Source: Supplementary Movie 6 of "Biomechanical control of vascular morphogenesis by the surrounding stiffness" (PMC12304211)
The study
The authors grow human umbilical vein endothelial cells (HUVECs) in a microfluidic chip, where they sprout into a fibrin-collagen gel and form vessel-like branches with a lumen. They ask how movement of the endothelial cells at the branch tip, branch elongation and lumen development relate to one another.

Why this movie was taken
It is one of the time-lapses of the basic on-chip assay, without added pericytes, gel stiffening or extra pressure, used to track a tip cell and the nearby lumen together. Label-free differential interference contrast (DIC), single panel, showing one angiogenic branch. The red line is the manually tracked path of the tip cell, followed by the centre of its nucleus; it is a drawn overlay, not a fluorescent marker. In the analysis, lumen area was measured within 25 µm on either side of the nucleus. The clock at upper left is hours:minutes, from 00:00 to 03:00; images for this tracking were taken every 5 min. No scale bar is visible in the frames supplied.

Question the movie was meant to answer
How does the tracked tip cell move over time, and what does the lumen near it do over the same period?

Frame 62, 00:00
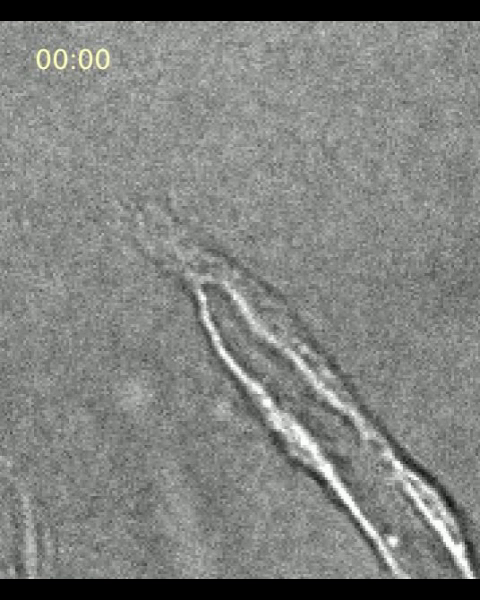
This HUVEC branch is already a tube almost to its front: endothelial cells enclose a lumen, and a leading cell extends beyond it into the fibrin-collagen gel. In sprouts generally, the tip cell pulls on matrix through actin-rich protrusions and integrin adhesions, while the cells behind it keep their junctions, polarise an apical surface toward the cavity and lengthen the stalk. Lumens can be opened by fluid pressure, apical membrane remodelling or cell rearrangement, and actomyosin contraction in the wall can resist or narrow them. DIC shows boundaries but none of these forces or molecules.

Here two sharp inner wall edges run along the branch and converge on a narrow, apparently closed end, so the lumen reaches close behind the tip. Ahead of it, only thin, faint protrusions spread into the gel. The wall is uneven: one flank near the front is thick and granular, probably holding a cell body, and local swellings farther back probably mark nuclei of other wall cells. The tracked nucleus cannot be identified with confidence yet, since no path has been drawn.

The experiment will test whether the lumen near this nucleus extends, widens or narrows as the cell advances, stalls or reverses. One frame gives the starting geometry, not a direction of movement.

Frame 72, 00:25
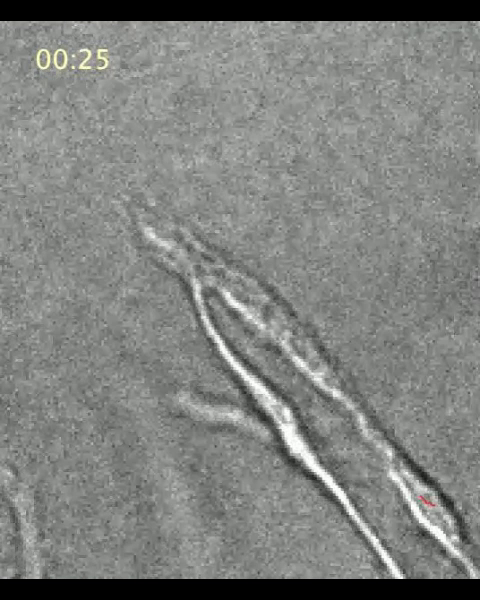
The tracked endothelial cell has begun a small move forward, with little change in the lumen beside it. Its path lies in a swelling of the wall well behind the front, so I correct my earlier picture of a tip cell ahead of the lumen: this nucleus sits alongside an open cavity, and other cells occupy the front. It barely shifts at first, then takes a short step tipward, much less than the length of its own swelling. One such step could be the nucleus moving within an elongated cell rather than the whole cell migrating.

The lumen keeps roughly the same width here, and its closed end does not advance. The leading protrusions reshape without net extension, while the wall cell near the front thickens outward, perhaps as cytoplasm or a cell body moves in. A blurred process also lengthens sideways from the opposite flank, most clearly around 00:15, probably an actin-driven protrusion outside the focal plane exploring the gel.

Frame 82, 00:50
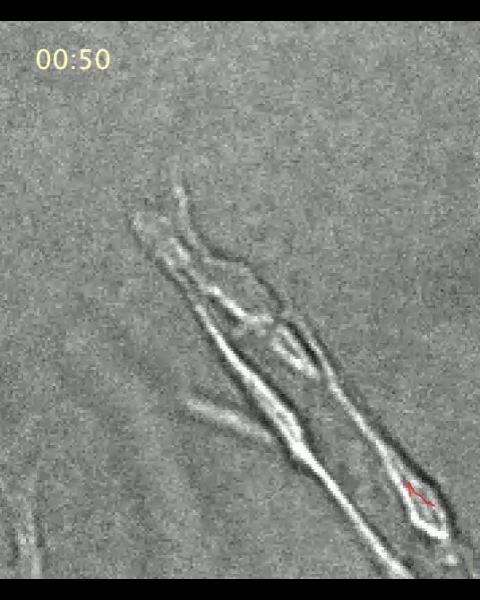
The tracked endothelial cell keeps creeping tipward, and now the cell body seems to move along with the nucleus. The path lengthens in small steps until about 00:45, then hooks slightly back at 00:50, too little to call a reversal. Meanwhile the tapered rear of the swelling shortens into a blunt end. That favours whole-cell migration with rear retraction over the nucleus merely sliding inside a stationary cell; actomyosin contraction and adhesion release are the probable drivers. The lumen beside this cell stays open at about the same width.

Farther forward, the previously continuous thick flank resolves into a bulging front cell and a separate slender, blunt-ended body bordering the cavity, joined behind by thin wall. These may be neighbouring cells rearranging, though junctions are not visible. The front cell sends out a new process from about 00:40, which lengthens quickly by 00:50. The lumen's closed end narrows as its opposite wall straightens, so protrusion here is not yet matched by lumen advance.

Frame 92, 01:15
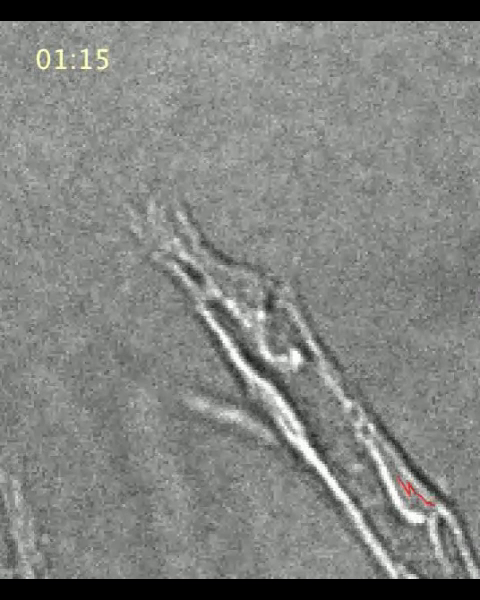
The tracked endothelial cell stalls until about 01:05, its path doubling back and forth over much less than its own length; two short steps, at 01:10 and 01:15, then carry it slightly beyond its earlier forward limit. Adhesion and contraction may be working against each other here, although the smallest reversals could be nuclear wobble or tracking error. The cell's rear stays blunt and rounds further into the cavity, so the lumen beside it remains open but slightly narrower. Another thin-edged profile appears just behind from 01:10, possibly a neighbouring wall cell following.

Nearer the front, the slender body bordering the lumen shortens steadily into a compact form by 01:10, then appears at 01:15 as a hooked edge continuous with the bulky front cell. It may therefore have been part of that cell's trailing region rather than a separate neighbour, as I suggested earlier; overlap in depth remains possible. The long front process shortens by 01:00, and several short fingers replace it without net branch extension. The lumen's closed end does not advance, but from about 00:55 a short cavity-like profile lies just ahead, separated by a thin bright bar. It could be a small separate space, perhaps vacuolar, as vacuoles are known to build lumens in other endothelial cells (PMC3899873), or only overlapping cell edges.

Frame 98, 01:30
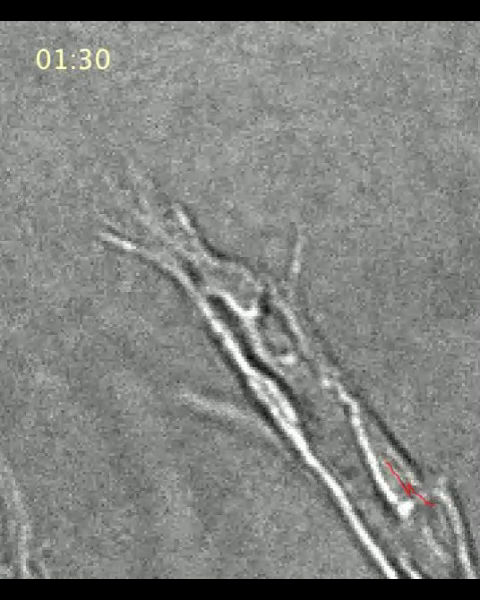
The tracked endothelial cell has left its stall and now moves persistently tipward, adding a small forward step at each time point without reversal. Its tapered front along the wall shifts the same way, while its blunt rear narrows and draws forward, strengthening the case for whole-cell migration with rear retraction. By 01:30 an apparent gap separates this rear from the blunt, outward-turned front of the cell behind. A thin overlap or junction probably still seals the wall out of focus, since the tube shows no collapse. The lumen beside the nucleus stays open; the withdrawing rear corner frees a little space, but there is no clear sustained widening.

At the front, the endothelial cells extend longer, splayed processes, and a thin lateral process appears from the outer flank at 01:20 and is distinct by 01:30, probably probing the gel. The hooked rear of the front cell now curves into a closed oval outline around clearer space, which could be a vacuole-like cavity, a fold of the cell over the lumen or simply its retracting edge. The lumen's closed end does not advance, and the small profile ahead of it remains separate, so protrusion and tracked-cell advance are still not accompanied by clear forward lumen extension.

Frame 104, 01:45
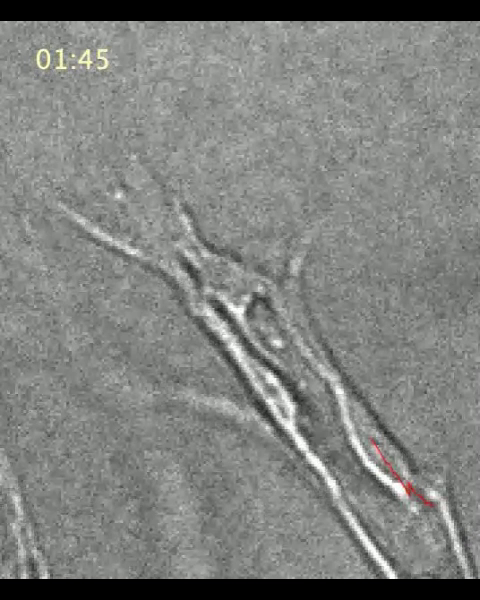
The tracked endothelial cell continues its run toward the tip without reversal, with larger steps at 01:40 and 01:45, and its bulge moves with it. The inner shoulder ahead of the nucleus shifts forward, while the rear corner that jutted into the cavity shrinks and flattens toward the outer wall by 01:45. This further supports whole-cell migration, with rear retraction probably driven by actomyosin. The lumen is constricted from both sides: space opens beside the withdrawing rear, but the advancing bulge takes up some ahead, and a granular cell body on the opposite wall now rounds up into the cavity. Beside the nucleus the lumen is therefore no wider, and is about three-quarters of its starting width. The cell behind brings its blunt front closer, narrowing the apparent gap between them; a junction may keep them coupled, though DIC cannot show it.

At the branch front, protrusion becomes concentrated: one process lengthens markedly into the gel while several neighbours shorten or fade. The outer lateral process bends and broadens at its base. The lumen's closed end stays nearly in place, so the nearby opening reflects wall-cell rearrangement rather than lumen extension.

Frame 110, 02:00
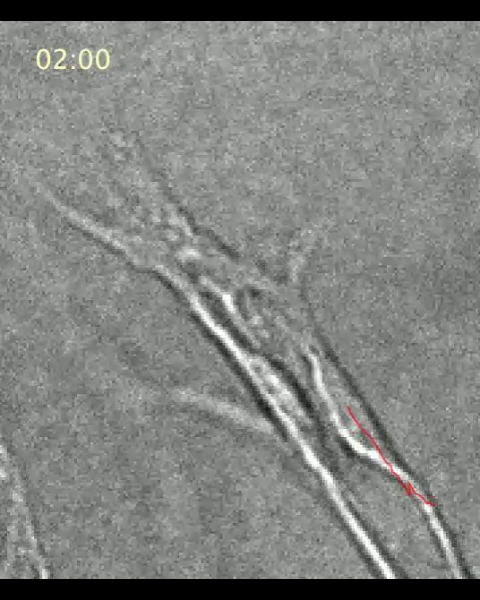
The tracked endothelial cell keeps migrating tipward without reversal, and the wall behind it now reads as one smooth, thin sheet. The apparent gap to the following cell closes by about 01:50 to 01:55, which fits my earlier guess that the two stayed joined by a thin overlap or junction. In zebrafish vessels, endothelial cells do move over one another while their junctions hold (PMC6119192). The whole bulge has moved with the nucleus, its rear tapering into this wall, so nuclear sliding alone is unlikely.

Lumen space is therefore redistributed: the cavity opens behind the departing cell but narrows ahead, where its bulge approaches the granular cell body on the opposite wall. That body looks longer and fuller by 02:00, adding to the constriction. The gain behind does not offset the loss around the nucleus, where the lumen is now about two-thirds of its starting width.

At the front, endothelial protrusions reach farther into the gel and broaden into a granular fan by 02:00, probably through actin-driven extension. The oval outline behind the front cell flattens and fades. The lumen's closed end advances little, if at all, although the bar separating it from the small profile ahead is fading.

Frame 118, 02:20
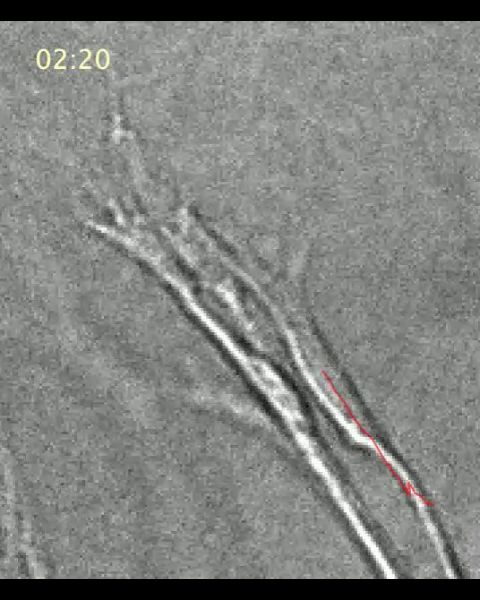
The tracked endothelial cell keeps migrating tipward at every time point without reversal, but its shape now changes as it goes. The nucleus advances farther than the rear shoulder, so the rounded bulge stretches into a long, low profile against the wall. Nuclear movement within an elongating cell therefore probably contributes here alongside whole-cell migration, perhaps because the cell is squeezing past the granular body opposite.

That body stays nearly in place, so the nucleus now draws level with the lumen's narrowest stretch. The cavity there persists as a slit less than half its starting width while remaining wide behind the cell; advance has not brought local widening.

At the front, the granular fan proves transient: its long side process shortens, the fan breaks into short fingers, and one thin, beaded process reaches ahead by 02:20. The bulky front cell thins. The bar at the lumen's old closed end is gone by about 02:05, and a narrow channel-like profile now runs past that point along the opposite wall, while the tracked cell's inner edge continues into a long contour toward the tip. The lumen may have joined the small space ahead and lengthened a little as a narrow channel, but overlapping cell edges could look the same.

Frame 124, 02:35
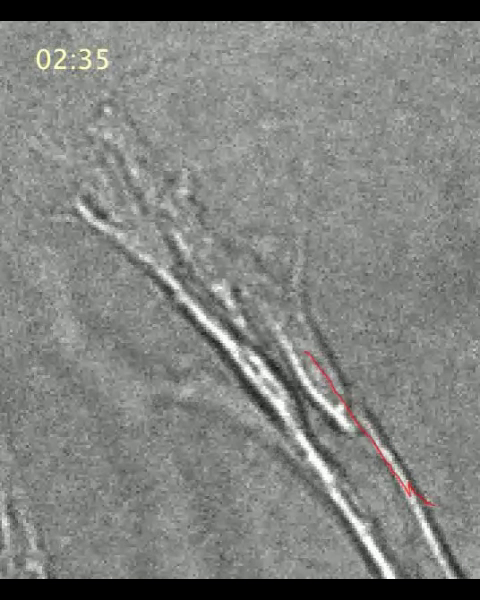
The tracked endothelial cell keeps migrating tipward, and its rear now moves more nearly in step with the nucleus. The nucleus advances at each time point, with a shorter last step at 02:35. The rear shoulder creeps forward until 02:30, then at 02:35 stands as a blunt end with an apparent gap to the wall behind. As at 01:30, a thin overlap or junction out of focus may still seal it. Rear withdrawal after the nucleus has pulled ahead fits whole-cell migration, probably actomyosin-driven, although the cell stays longer than before.

The granular body opposite, nearly static before, also shifts tipward and slims, so both walls are rearranging. The lumen opens a little behind the tracked cell's withdrawing rear; beside the nucleus it remains a slit, with at most slight relief.

At the front, the thin beaded process is joined by others in a broader fan, and the flank tip extends modestly. The long forward contour I considered a possible lumen channel fades, so forward lumen extension remains unresolved.

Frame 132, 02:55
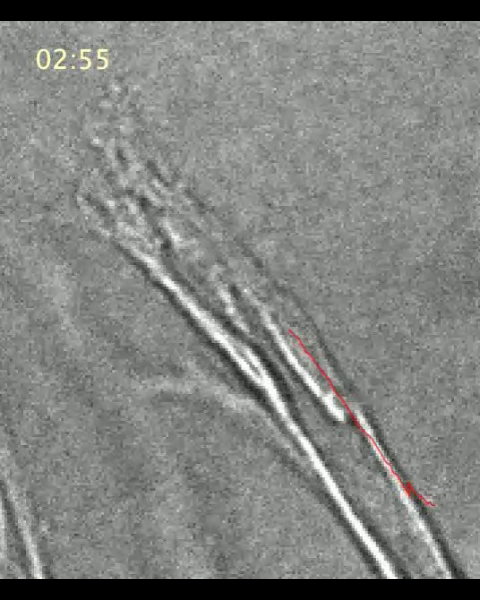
The tracked endothelial cell almost pauses, then speeds up: its nucleus creeps tipward until 02:50 and takes a clearly larger step at 02:55, without reversal. The blunt rear gains on the slow nucleus until about 02:45, then hardly moves as the nucleus steps ahead, so rear and nucleus advance alternately. The apparent gap to the wall behind persists; adhesions or a junction probably still hold the rear.

The granular body opposite shortens from behind and shifts tipward, leaving a smooth wall. Lumen space therefore opens behind the constriction as both cells withdraw their rears, while the slit beside the nucleus recovers only slightly, to a little over half its starting width. The slit can be followed a little ahead between the two inner edges, but a closed front is not resolved.

At the front, the outer lateral process retracts by 02:45 and the outer contour smooths. The opposite flank tip breaks into short fingers, while the central fan extends modestly, so protrusive activity becomes more aligned with the branch axis. The blurred lateral process farther back begins to look forked by about 02:50.

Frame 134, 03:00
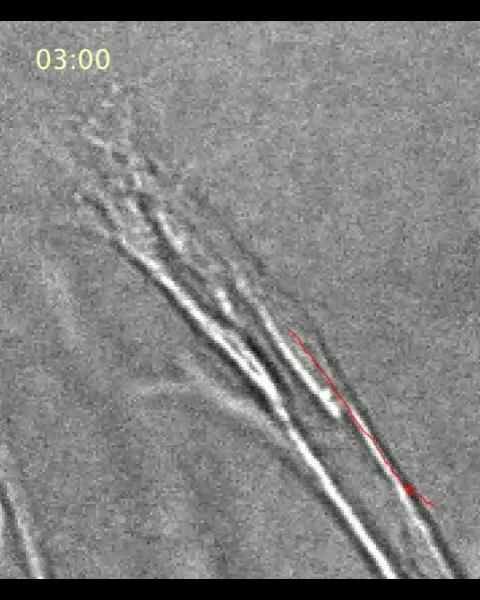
The tracked endothelial cell slows again at the end: its nucleus adds only a very short tipward step, while its blunt rear edges forward by a similar or slightly larger amount. After the larger nuclear step at 02:55, this fits slow rear release, probably still limited by adhesions or a junction. The cavity beside the nucleus remains a slit, and the wider lumen behind the rear gains little. Opposite, a small break in the wall edge now appears behind the other cell body, perhaps marking a cell boundary, with no sign of tube collapse.

At the front, endothelial protrusions splay sideways without clear net extension. The blurred lateral process farther back is now distinctly forked, with one arm turned tipward.

Over three hours, the tracked cell crept, stalled, then migrated persistently tipward. Lumen space opened behind it but narrowed to a little over half its starting width beside it, as it drew level with the opposite body; any forward extension of the lumen was slight and uncertain. Cell advance and nearby widening were therefore not simply coupled here; one branch cannot establish cause.

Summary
Endothelial cells form the wall of this sprout, so a cell that migrates along the wall can reshape the cavity as well as supply cells toward the front. At 00:00 the tube has an open lumen that closes just behind thin protrusions. The tracked cell lies in the wall well behind that front. It creeps forward until about 00:45, stalls with tiny reversals until about 01:05, then migrates persistently tipward. Its run is about twice as fast between 01:40 and 02:30 as just before or after; it then slows, with one larger step at 02:55. Its bulge and rear travel too, so the whole cell migrates, although it lengthens after 02:00 as the nucleus pulls ahead and the rear follows in turns. Actomyosin-driven rear release is probable but unseen. A cell body on the opposite wall swells into the cavity from about 01:30 and drifts tipward. Lumen space opens behind the tracked cell as the wall thins, while the cavity beside it becomes a slit as the two cells draw level. Front protrusions repeatedly extend and retract, yet reach farther into the gel by 03:00 than at the start. Any lumen extension with them is slight and uncertain.

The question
The movie answers partly. Movement is clear: creep and stall (to 01:05), a persistent tipward run (fastest 01:40–02:30), then slowing (03:00). The lumen beside the nucleus is about three-quarters of its starting width by 01:45, less than half at 02:20, and a little over half at 03:00. Sustained advance thus coincided with local narrowing, not widening. A narrower starting region explains little of this, because the same stretch was almost as wide at 00:00; the opposite body and the tracked cell's own bulge closed it. Behind the cell, the cavity regained about its earlier width or more. In another branch from the same assay, the cavity reached the tip and widened in the last half hour while its tracked cell halted and turned back, so lumen extension can be visible in such DIC images; here none is clear. Widths come from one focal plane, not areas or volumes. One branch cannot show whether migration narrows the lumen, whether a narrow lumen permits migration, or whether both follow from cell crowding.

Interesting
First, the tracked "tip" cell starts behind other cells, draws level with the one opposite and gains on the front without visibly taking the lead. This could be an early stage of overtaking, known from mouse aortic sprouts (PMC6594931). I am confident of its position, but not of exchange. Mosaic nuclear and membrane labels with longer tracking would test it.

Second, apparent gaps open behind its rear (about 01:30, and from 02:35), yet the tube does not collapse. A thin overlapping, junction-sealed wall could allow cells to move without leaking; in zebrafish, endothelial cells move over each other while keeping junctions (PMC6119192). Confidence is moderate; VE-cadherin imaging in three dimensions with dextran perfusion would test it.

Third, a small cavity-like profile sits just ahead of the lumen's closed end from about 00:55, and the bar between them is gone by 02:05, leaving a faint narrow channel that fades by 02:35. The lumen may have extended by joining a separate space, but overlapping cell edges could look the same. Confidence is low; a membrane label and luminal dextran would distinguish them.

Fourth, a lateral process from the opposite flank lengthens by 00:15, persists to 03:00 and looks forked from about 02:50, while tip protrusions turn over. It could be a side branch beginning, or a neighbouring structure out of focus. Confidence is low; confocal stacks, lineage labels and longer imaging would distinguish these.

